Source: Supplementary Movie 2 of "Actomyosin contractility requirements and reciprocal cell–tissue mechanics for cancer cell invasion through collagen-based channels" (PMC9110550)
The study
The authors cut straight, open microtracks of different widths into a dense 3D collagen gel (6 mg/ml) with a two-photon laser, let human HT1080 fibrosarcoma cells enter them, and study the mechanical interplay between cells and collagen. The protease inhibitor GM6001 is present to limit collagen breakdown.

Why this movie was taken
It is part of the image analysis of the collagen around a wide track (about 20 µm). Grey speckle is collagen, seen by confocal reflection; the dark horizontal band is the ablated track. Yellow and red show fluorescently labelled cells; the exact marker for each colour is not stated for this file. Small coloured dots are collagen speckles tracked by hand, and the lines are their paths over time; they are not cells. Single view. The number at top left appears to be the frame number (1 to 50); stacks were taken every 4 min according to the matching figure. Scale bar 20 µm.

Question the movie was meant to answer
Does the collagen around the track move while cells are in the track, and if so where, when and in which direction?

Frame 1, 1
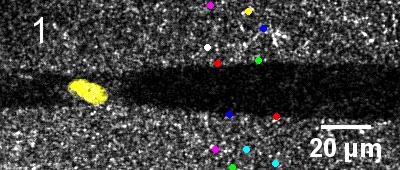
Here a human fibrosarcoma cell (HT1080) sits in an open track through dense fibrillar collagen, and the system under study is the mechanical exchange between the two. In other work, such cells pull with actomyosin through integrin adhesions, drawing fibres toward themselves, while a protruding or squeezed cell can push walls outward. GM6001 blocks matrix metalloproteinases, so wall displacement should mostly reflect force rather than digestion. The gel's response also matters: collagen that springs back after a cell leaves was strained elastically, whereas collagen that stays displaced has been remodelled.

At the start, one labelled cell occupies the track, and the stretch ahead, beside the marked collagen speckles, holds no visible label. The labelled body is a smooth oval about 17 by 8 µm, probably a nucleus, so unlabelled cytoplasm and protrusions may already extend further. The track is about 20 µm wide in the empty stretch but nearer 13 µm around the cell. The cell may have already pulled both walls inward, but uneven ablation or gel relaxation could produce the same taper. The speckles lie on both sides, from the wall to roughly 20 µm deep, and have no paths yet, so they provide a baseline for wall movement if the cell advances.

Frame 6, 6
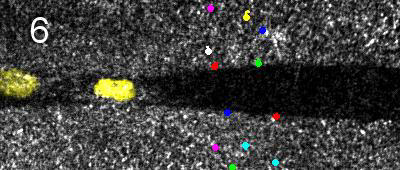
The leading cell migrates along the track while the collagen ahead closes in on it, which fits traction better than outward pushing. Its probable nucleus advances about 10 µm in five frames (about 0.5 µm/min) and turns from oblique to aligned with the track. A second labelled cell follows from behind.

Most marked speckles in the upper gel shift about 1-2 µm toward the track. The lower gel moves less evenly: some speckles rise 1-1.5 µm, others barely move. Because the two sides move in opposite directions, stage drift alone cannot explain this. The wall speckles nearest the cell also shift slightly back toward it, as expected if it hauls fibres rearward.

These speckles lie 30 µm or more ahead of the nucleus, so the pull probably comes from unlabelled protrusions gripping the walls, or is transmitted through the fibre network. The taper moving forward with the cell supports cell-driven narrowing over uneven ablation, though slow gel relaxation could still contribute.

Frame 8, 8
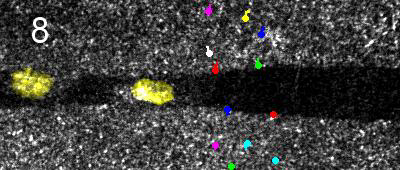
The leading cell speeds up, and the collagen in front of it keeps drawing inward from both sides, which strengthens the case for pulling. Its probable nucleus covers about 15 µm in 8 min (nearly 2 µm/min, up from 0.5) in two similar steps. It stays about the same size, so it is not visibly squeezed. The follower advances only about 6 µm, so the gap between them widens.

The lower gel now joins in more consistently: most of its speckles rise about 1 µm while the upper ones descend 1-1.5 µm, narrowing the track by 2-3 µm at the wall speckles nearest the cell. These still lie about 17 µm ahead of the nucleus. A faint haze in the track now reaches almost to them; it is probably reflection from unlabelled cytoplasm, which would put a gripping front there. The longitudinal shifts are mixed, though the farther lower wall speckle moves about 1 µm back toward the cell.

Behind the leader, the walls have not clearly reopened. With the follower close, that cannot yet separate lasting remodelling from continued tension.

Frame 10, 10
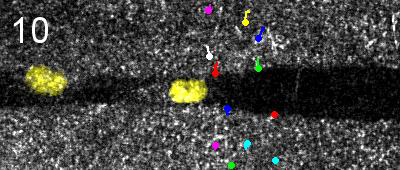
The leading cell keeps migrating fast while the collagen beside it is still drawn inward, now mostly from the upper side. Its probable nucleus travels about 14 µm in 8 min (1.7 µm/min, slowing slightly) and comes within about 3 µm of the nearest upper wall speckle. The follower advances only 5-6 µm.

Most upper speckles descend another 1-2 µm, and one deeper speckle also shifts about 1 µm back toward the cell. The lower speckles barely move (0.5 µm or less), and the farther walls hold still, which argues against stage drift. The cell probably grips the upper wall more strongly, or that side of the gel is softer. The walls do not bulge as the nucleus arrives, so pulling still outweighs pushing.

The haze edge advances about 6 µm, so the nucleus closes on it by about 8 µm. A travelling haze fits unlabelled cytoplasm better than out-of-focus collagen, and the nucleus is probably being drawn forward into a protrusion that extends more slowly. Behind the leader, the track stays narrow and partly filled with reflective material, possibly the cell rear, so recoil cannot be judged.

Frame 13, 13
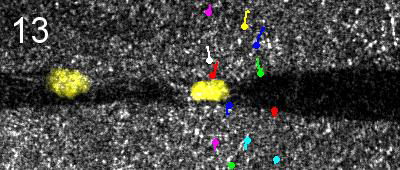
The leading cell slows as its probable nucleus comes level with the marked walls, yet the collagen is still drawn inward. The nucleus advances about 9 µm in 12 min (0.75 µm/min, about half of it in the first 4 min), and the follower now matches that pace. The cell may be building adhesion or tension here, but that is a guess.

The two walls respond in turn: upper speckles first descend about 1-1.5 µm, then most lower ones rise about 1 µm. This weakens my suggestion of lasting stronger grip or softer gel on the upper side. In the last 4 min, motion is clearest at the wall speckles roughly 12-18 µm ahead of the nucleus, while those beside it nearly stop, so the pulling zone has probably shifted forward.

The upper wall speckle slides about 1 µm rearward without being pushed out as the nucleus passes beneath. Behind the leader, the track darkens, supporting departing cell rear as its reflective filling, but stays narrow, with no clear recoil yet.

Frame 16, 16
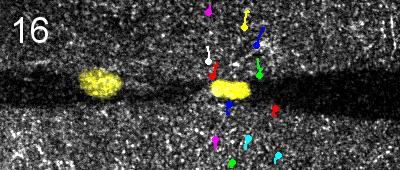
The leading cell still pulls the walls together just ahead of its nucleus, supporting the idea that its traction zone has moved forward. The wall speckles in front come about 2 µm closer together, while those level with the nucleus close by only about 1 µm. The lower gel does most of the moving: speckles from wall to depth rise about 1 µm or more, and the farthest also shifts about 1 µm forward, perhaps toward a grip farther along the track. Above, only the front wall speckle clearly descends, by about 1 µm in the first 4 min.

The leader's probable nucleus creeps 4-5 µm in 8 min, then advances about 5 µm in 4 min, after most of the collagen motion. That order fits tension building before the nucleus is drawn forward, but does not prove it. The follower covers 13-14 µm and gains on it.

The rear of the nucleus now passes the first upper wall speckle, which neither recoils nor bulges. Either tension persists there or the collagen is remodelled.

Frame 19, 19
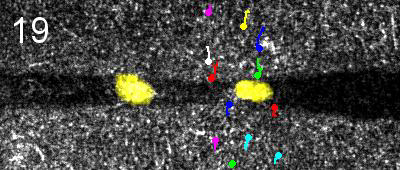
The leading cell keeps migrating while the collagen beside it largely holds its displaced position, so its advance no longer needs a large fresh inward step from the walls. Its probable nucleus moves about 9 µm in 12 min (0.75 µm/min), in fairly even steps. Most marked speckles shift by 0.5 µm or less. The front upper wall speckle slides about 0.5 µm rearward as the nucleus passes beneath, consistent with weak hauling. One deeper upper speckle jumps 1-1.5 µm inward and forward in the last 4 min, but it moves alone.

The nucleus has now cleared the first wall speckles on both sides, by about 9 µm at the upper one, yet neither recoils; the upper one even drifts slightly inward. This leans toward lasting remodelling, but an unlabelled cell rear could still hold tension there.

The follower covers about 13 µm, fastest in the first 4 min, and closes on the leader. Its labelled body tapers and tilts toward the lower wall, perhaps pulled by adhesion there. Its approach may reload these walls before any recoil shows.

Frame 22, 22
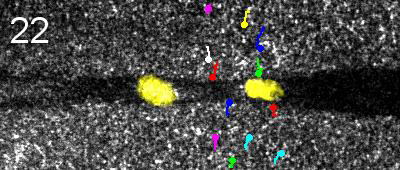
The leading cell slows while the walls beside its probable nucleus stop closing and open very slightly, so local inward pull is probably easing. The nucleus advances about 4 µm in 12 min (0.3 µm/min), half of it in the last 4 min. The front wall speckles flanking it separate by only about 1 µm, because the upper one shifts outward while its lower partner holds still. That is close to what hand tracking can resolve, so a push by the nucleus cannot be claimed.

Several speckles on both sides, from wall to depth, shift up to 1 µm toward the upper gel, and most collagen well behind them moves the same way by a smaller amount. Some sample drift is likely, so the upper gel's outward motion alone cannot be called recoil. Wall separation is insensitive to such drift.

The rear wall pair, already passed by the nucleus, stays narrow and even closes by about 0.5 µm. That still fits remodelling, or tension from the unlabelled cell rear or the approaching follower. The follower advances steadily, about 9 µm, and again gains on the leader.

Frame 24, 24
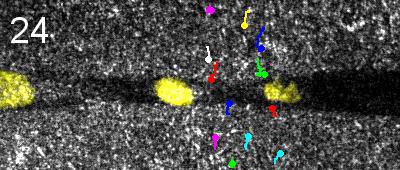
The leading cell resumes steady migration with no fresh pull from the walls as a whole. Its probable nucleus advances about 8 µm in 8 min (1 µm/min). The label in it dims and becomes notched, nearly two-lobed, as it nears the wider stretch. The nucleus may be folding or tilting out of the focal plane; with the marker unstated, a true shape change cannot be confirmed.

The front walls stop opening: their separation hardly changes, so the nucleus is not steadily pushing them apart. The upper front speckle slides forward 2-2.5 µm in two steps, undoing its earlier rearward slide. Local release of rearward tension would fit, but its neighbours do not follow.

The follower advances about 7-8 µm. As it comes within about 8 µm of the rear upper wall speckle, that speckle moves about 1 µm inward and slightly back toward it, more than the small shift of most speckles, perhaps the follower's own pull. A third labelled cell enters behind. Its body, about 16 µm across, nearly fills the track, but no marked collagen there reports whether it pushes.

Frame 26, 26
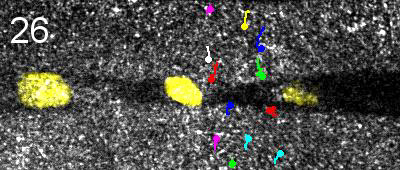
The lower collagen relaxes slightly outward as the leading cell moves off, while the upper gel mostly holds, so a small part of the earlier inward displacement may be elastic. Four lower speckles at and near the wall sink about 0.5-1 µm, but the deeper two stay put, which argues against uniform drift. The rear wall pair opens by only about 0.5 µm, its first hint of reopening. This is too small to decide against lasting remodelling, and the follower, now about 4 µm behind the upper rear speckle, could be pushing.

The leader's probable nucleus advances about 7-8 µm (nearly 1 µm/min) and clears the front wall pair. These walls do not reopen; both slide about 1 µm rearward, consistent with hauling. The label thins and dims further, perhaps because the nucleus is leaving the focal plane.

The follower slows to about 4 µm and tilts across the track. The third cell speeds in at about 2 µm/min. Its labelled body, about 22 by 16 µm, is wider than the dark gap ahead, so it will have to squeeze or push if that gap is truly this narrow.

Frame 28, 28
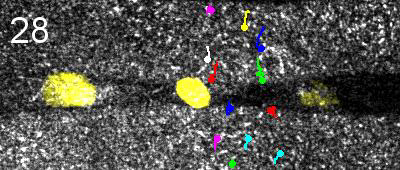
The collagen now moves mostly locally at the walls. The upper front wall speckle descends about 2 µm, mostly in the first 4 min, while the lower front one holds still. The dark gap there also narrows, by about 1 µm, so the walls close behind the leader's probable nucleus, though the single speckle may overstate it. That argues against simple elastic recoil there. The leader's unlabelled rear or the follower's protrusions probably pull them in.

The rear pair opens by about 1.5 µm because the lower speckle sinks in one step; the upper one stays put even as the follower's nucleus reaches it. The nucleus has not yet reached the lower speckle, so loss of tension or a push from its unlabelled front fits better than nuclear contact. Deeper speckles hardly move, so it is not drift or broad relaxation.

The leader advances about 7-8 µm, still dimming; the follower covers only about 4 µm and becomes rounder. The third cell moves steadily at about 1.3 µm/min without its labelled body narrowing, so it is either displacing the walls or the track is wider than the dark gap suggested. Bright reflection travels at its front, perhaps cytoplasm or compressed collagen.

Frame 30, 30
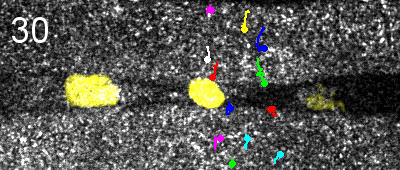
The upper front wall keeps closing between the leader and the follower. Its wall speckle moves about 1 µm forward, then 1-1.5 µm inward, while its lower partner holds still, and the dark gap narrows by about another 1 µm. The forward shift favours fibres dragged by the leader's unlabelled rear over hauling by the follower, which should move them rearward. A deeper upper speckle and a lower one also shift about 1 µm forward in the last 4 min, but most neighbours stay put, so tracking jumps remain possible.

The follower speeds up slightly, covering about 5-6 µm. As its probable nucleus slides under the rear upper wall speckle, that speckle shifts nearly 1 µm outward and slightly forward. The rear walls are now about 12.5 µm apart, close to the nucleus's own 13-14 µm width, so a gentle push by the nucleus is plausible here, though easing tension would look the same. The leader advances about 3 µm, then stalls, its label ragged and still dim.

The third cell advances about 9 µm, closing on the follower. Its labelled body stays about 15 µm wide, but its front now tapers toward the narrower gap, perhaps the start of squeezing; without marked collagen there, wall displacement cannot be excluded.

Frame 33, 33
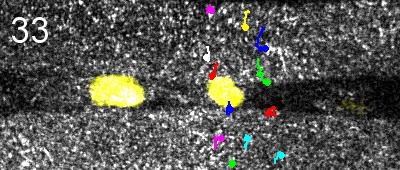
The front walls now reopen by about 2 µm, mostly in the last 4 min, just as the leader moves ahead faster. This fits the leader's rear loosening its hold and some collagen springing back elastically. The leader's fading label creeps at first and then advances roughly 6-9 µm in that same step, though loss of focus blurs its true position. The lower front speckle sinks about 1.5 µm; the upper one moves about 1 µm forward and slightly outward. Two other upper speckles also shift about 0.5-1 µm outward, while deeper lower collagen stays put. The follower's nucleus is still 8-10 µm behind the front pair, so direct nuclear pushing there is unlikely, though its unlabelled front could push.

The follower advances about 8 µm and nearly fills the gap between the rear walls, which open by about another 1 µm to 13.7 µm, close to the width of its nucleus. The opening therefore matches the nucleus passing, as a gentle push would produce.

The third cell covers about 10 µm steadily. Its front rounds up again and its width holds near 15 µm, so the taper I read as possible squeezing did not develop. The track darkens behind it, probably as its reflective rear leaves.

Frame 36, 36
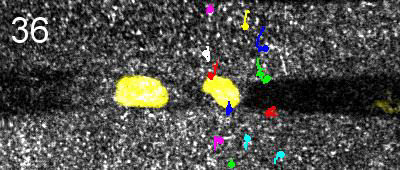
The leader's rear leaves the marked stretch, and the walls there open only a little. The track ahead of the follower darkens within about 12 min from the front walls to the leader's faint label some 45 µm ahead, as expected if a reflective cell rear has withdrawn. The upper front speckle shifts about 1 µm outward, mostly in the first 4 min, while its lower partner stays put. The upper speckle's path still ends roughly 7 µm inward of its start, and the emptied track is about 13-14 µm wide where it began at about 22 µm. Elastic recoil there is therefore small and remodelling likely, although cells at either end could still hold tension.

The follower stalls, then its probable nucleus shifts back about 2 µm over the last 8 min and lies oblique between the walls. Loss of forward anchorage could explain the reversal. Beside it, one deeper upper speckle moves about 1.5 µm outward and one lower speckle about 1 µm, but the wall speckles hardly separate.

The third cell advances about 10 µm, slowing late, without narrowing. Behind it a dark, label-free stretch appears, about 18-20 µm wide where the walls stood only 13-16 µm apart at the start. The third cell has probably pushed these walls outward, or they have sprung back behind it.

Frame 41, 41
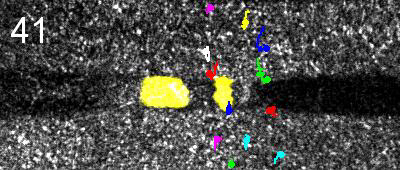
The follower stops migrating and its label reorganises into an upright bar, while the wall collagen around it barely moves. The label first becomes kidney-shaped, then its rear edge draws forward to a front edge that stays put, leaving a body about 9 µm along the track and 15 µm across, with about a third less area. A nucleus turning in place could look like this. Chromosomes gathering into a metaphase plate would also explain the arrest, the earlier rounding and the compaction, and a plate across the track would set the division axis along it; one untyped label cannot decide. In other 3D collagen work, HT1080 cells divide along the long axis of the cell (PMC4872764). Faint reflection extends several µm farther ahead, perhaps its cytoplasm.

The rear upper wall speckle shifts about 1 µm outward in the first 8 min and then holds, so any push is small. The front walls do not reopen after the leader leaves view, although the track between them is dark and label-free. That favours lasting remodelling, with residual tension from the follower still possible. Upper speckles set back from the wall creep about 1 µm outward.

Behind the third cell, the opposite holds: the label-free track stays reopened at about 18-19 µm, against about 13 µm at the start. Either this wide cell pushed the walls apart or their tension has been released.

The third cell advances about 9 µm but slows steadily, from about 0.7 to 0.25 µm/min, as it nears the stalled follower. Its width holds, so crowding or weaker traction is likelier than squeezing.

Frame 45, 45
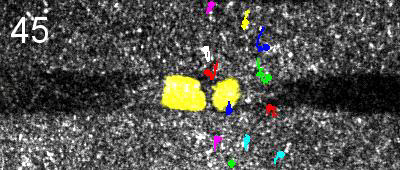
The follower remains arrested while its compact label broadens and tilts without splitting, and the wall collagen moves little. The upright bar persists for about 8 min, then broadens from 9 to about 12 µm along the track over the next 8 min, mostly forward. No two separating masses appear. A flattened nucleus turning back fits, but so does a metaphase plate rotating out of edge-on view, so neither reading is favoured. Faint reflection spreads farther between the front walls at the end, perhaps a new protrusion.

The third cell keeps a steady 0.5 µm/min, so its earlier slowdown did not continue. The gap to the follower shrinks from about 9 to 2-3 µm, and its labelled body shortens by about 2 µm and widens slightly, probably from crowding rather than wall squeezing. The track behind it stays open at about 18 µm.

The rear upper wall speckle moves about 1 µm back and outward, mostly before the follower broadens, so broadening did not push it. Both front wall speckles shift about 1 µm toward the upper gel without separating, so this is neither recoil nor renewed pulling. The front walls stay displaced, favouring remodelling there. Above the rear wall, however, two speckles set back from the track have crept outward until they lie within about 1 µm of where they started, so collagen on that side was largely strained elastically or has been pushed back by the cells now below it.

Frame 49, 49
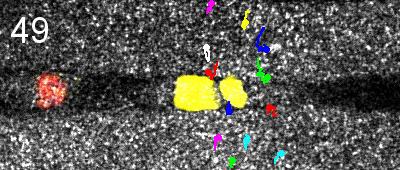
The third cell reaches the follower and the follower's label changes shape again, while the collagen beside them stays almost still. The third cell advances about 5 µm in 16 min (0.3 µm/min) without narrowing. The follower's label narrows, becomes an oblique band, notches on its rear side and then fills out slightly, advancing only about 3 µm. The re-expansion at clock 45 was therefore temporary. The follower has now been stalled for nearly an hour, and the repeated change between band and plumper body is what a compact metaphase plate would show if it turned within the cell. A flexible nucleus deformed by crowding from behind remains possible, but the change begins before the labels meet.

The wall speckles shift by about 0.5 µm or less, even as the third cell's front passes under the rear upper one. Any push is weak, and the front walls remain displaced without renewed traction. Farther ahead, the track narrows by about 1 µm as faint reflection fills it, perhaps unlabelled protrusions pulling on it.

A fourth cell enters the wider stretch at nearly 2 µm/min, much faster than the crowded pair. It carries a different, mottled fluorescent signal, perhaps reflecting a different cell state or label level, but the unstated marker prevents saying which.

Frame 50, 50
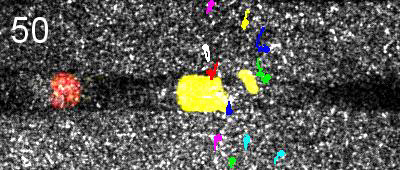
The follower's label abruptly splits off a thin band, most likely because the cell has entered anaphase, while the collagen holds. Its plump oblique body is replaced by a band about 12 by 5 µm, with roughly half its former area, displaced about 8 µm forward and toward the upper wall in 4 min. The band keeps the tilt of the earlier oblique plate and has moved roughly at right angles to it. On the opposite side, behind and below the former plate, the third cell's labelled front grows by about 3 µm while its rear advances only about 1 µm, so the missing half of the label probably lies against or over that front. One separating chromosome set on each side would explain the halved area, the direction and the speed, and also the long arrest before it. The two labels overlap and the movie ends here, so division is the best reading rather than proven; sudden nuclear release or partial loss of focus could still explain the thin band, but not so easily the gain behind it.

The rear upper wall speckle slips about 1 µm forward; most others stay put, so the event does not visibly push the walls. The front lower marker is lost, so front wall separation cannot be measured, but its upper partner remains displaced about 7 µm inward, favouring remodelling there. The fourth cell continues at about 1.5 µm/min.

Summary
Migrating HT1080 cells pull collagen around an open track toward themselves, probably through actomyosin and integrin adhesions, which are known from other work but not visible here. During the first 48 min (clocks 1-13), the leading cell advances as upper speckles move inward mostly by 5-6.5 µm and most lower ones by 1-4 µm. Most of this precedes its probable nucleus, implicating an unlabelled gripping front. Wall separation falls from about 20.5 to 12 µm at the rear pair and 22.5 to 15.5 µm at the front pair, and by clocks 19-24 to about 10 and 13 µm.

Movement then becomes small and local. The leader passes the marked walls by clock 26 and leaves view after clock 36. Following cells produce no comparable inward wave beside the markers. The rear walls instead reopen, mostly as the follower's nucleus passes, to about its own width. The follower stalls from about clock 34, and its label compacts, turns and finally splits off a thin band, probably in division, while a third cell crowds behind.

By clock 50 (196 min), the rear pair is about 15 µm apart, while the upper front speckle remains about 7 µm inward. Behind the third cell the track opens to 18-19 µm, from about 13 µm at the start. Recovery is therefore partial and very uneven.

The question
The collagen does move, mainly inward from both sides, most strongly above and before the leader's nucleus arrives. Clocks 1-13 show this clearly; opposite motion of the two sides excludes drift alone. Lengthwise motion is smaller and mixed. Other work from the same assay describes cells pulling 20 µm tracks down to their own diameter (PMC12998415).

Later motion is mostly outward and depends on place. The rear walls reopen by about 4-5 µm between clocks 26 and 50, and two upper speckles set back from the rear wall return to within about 1 µm of their starts. The track behind the third cell also reopens. Ahead of the follower, the stretch the leader has vacated is dark and label-free from about clock 36 yet stays only 14-16 µm wide, against 22 µm at the start, so local remodelling is likely there. The marked lower speckles stay 2-4 µm inward, but the lower collagen pattern as a whole drifts most of the way back, so individual tracks may overstate permanence.

The movie answers where, when and direction clearly, but cause and permanence only partly: cell edges are unlabelled, cells at either end may keep empty stretches under tension, and one lower marker is lost.

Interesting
First, collagen recovers where the third cell has passed but not ahead of the follower. The third cell's labelled body, about 15 µm wide, may have pushed the walls apart; or tension was released there but persists ahead. The difference is clear, the cause uncertain. Detaching all cells while measuring fibre strain would separate tension from remodelling; in other gels, cell forces leave part of the deformation irreversible within an hour (PMC6472805).

Second, the follower's arrest, compact plate-like label and sudden half-sized band at clock 50 fit mitosis ending in anaphase. My confidence is moderate: the second half would overlap the third cell's front, and the marker is not stated. HT1080 cells in such tracks have been labelled with the nuclear marker H2B-eGFP (PMC12998415), and they divide along the cell's long axis in collagen (PMC4872764), as this plate's initial orientation across the track would predict. A few more frames, or tubulin labelling, would decide.

Third, the fourth cell carries a different, mottled signal and enters at 1.5-2 µm/min. It might differ in cell-cycle state, if the label reports that, or merely in label level or reporter. Its speed may only reflect the reopened space ahead of it. Confidence is low with one cell; identifying the reporter and tracking many cells at matched spacing would test it.

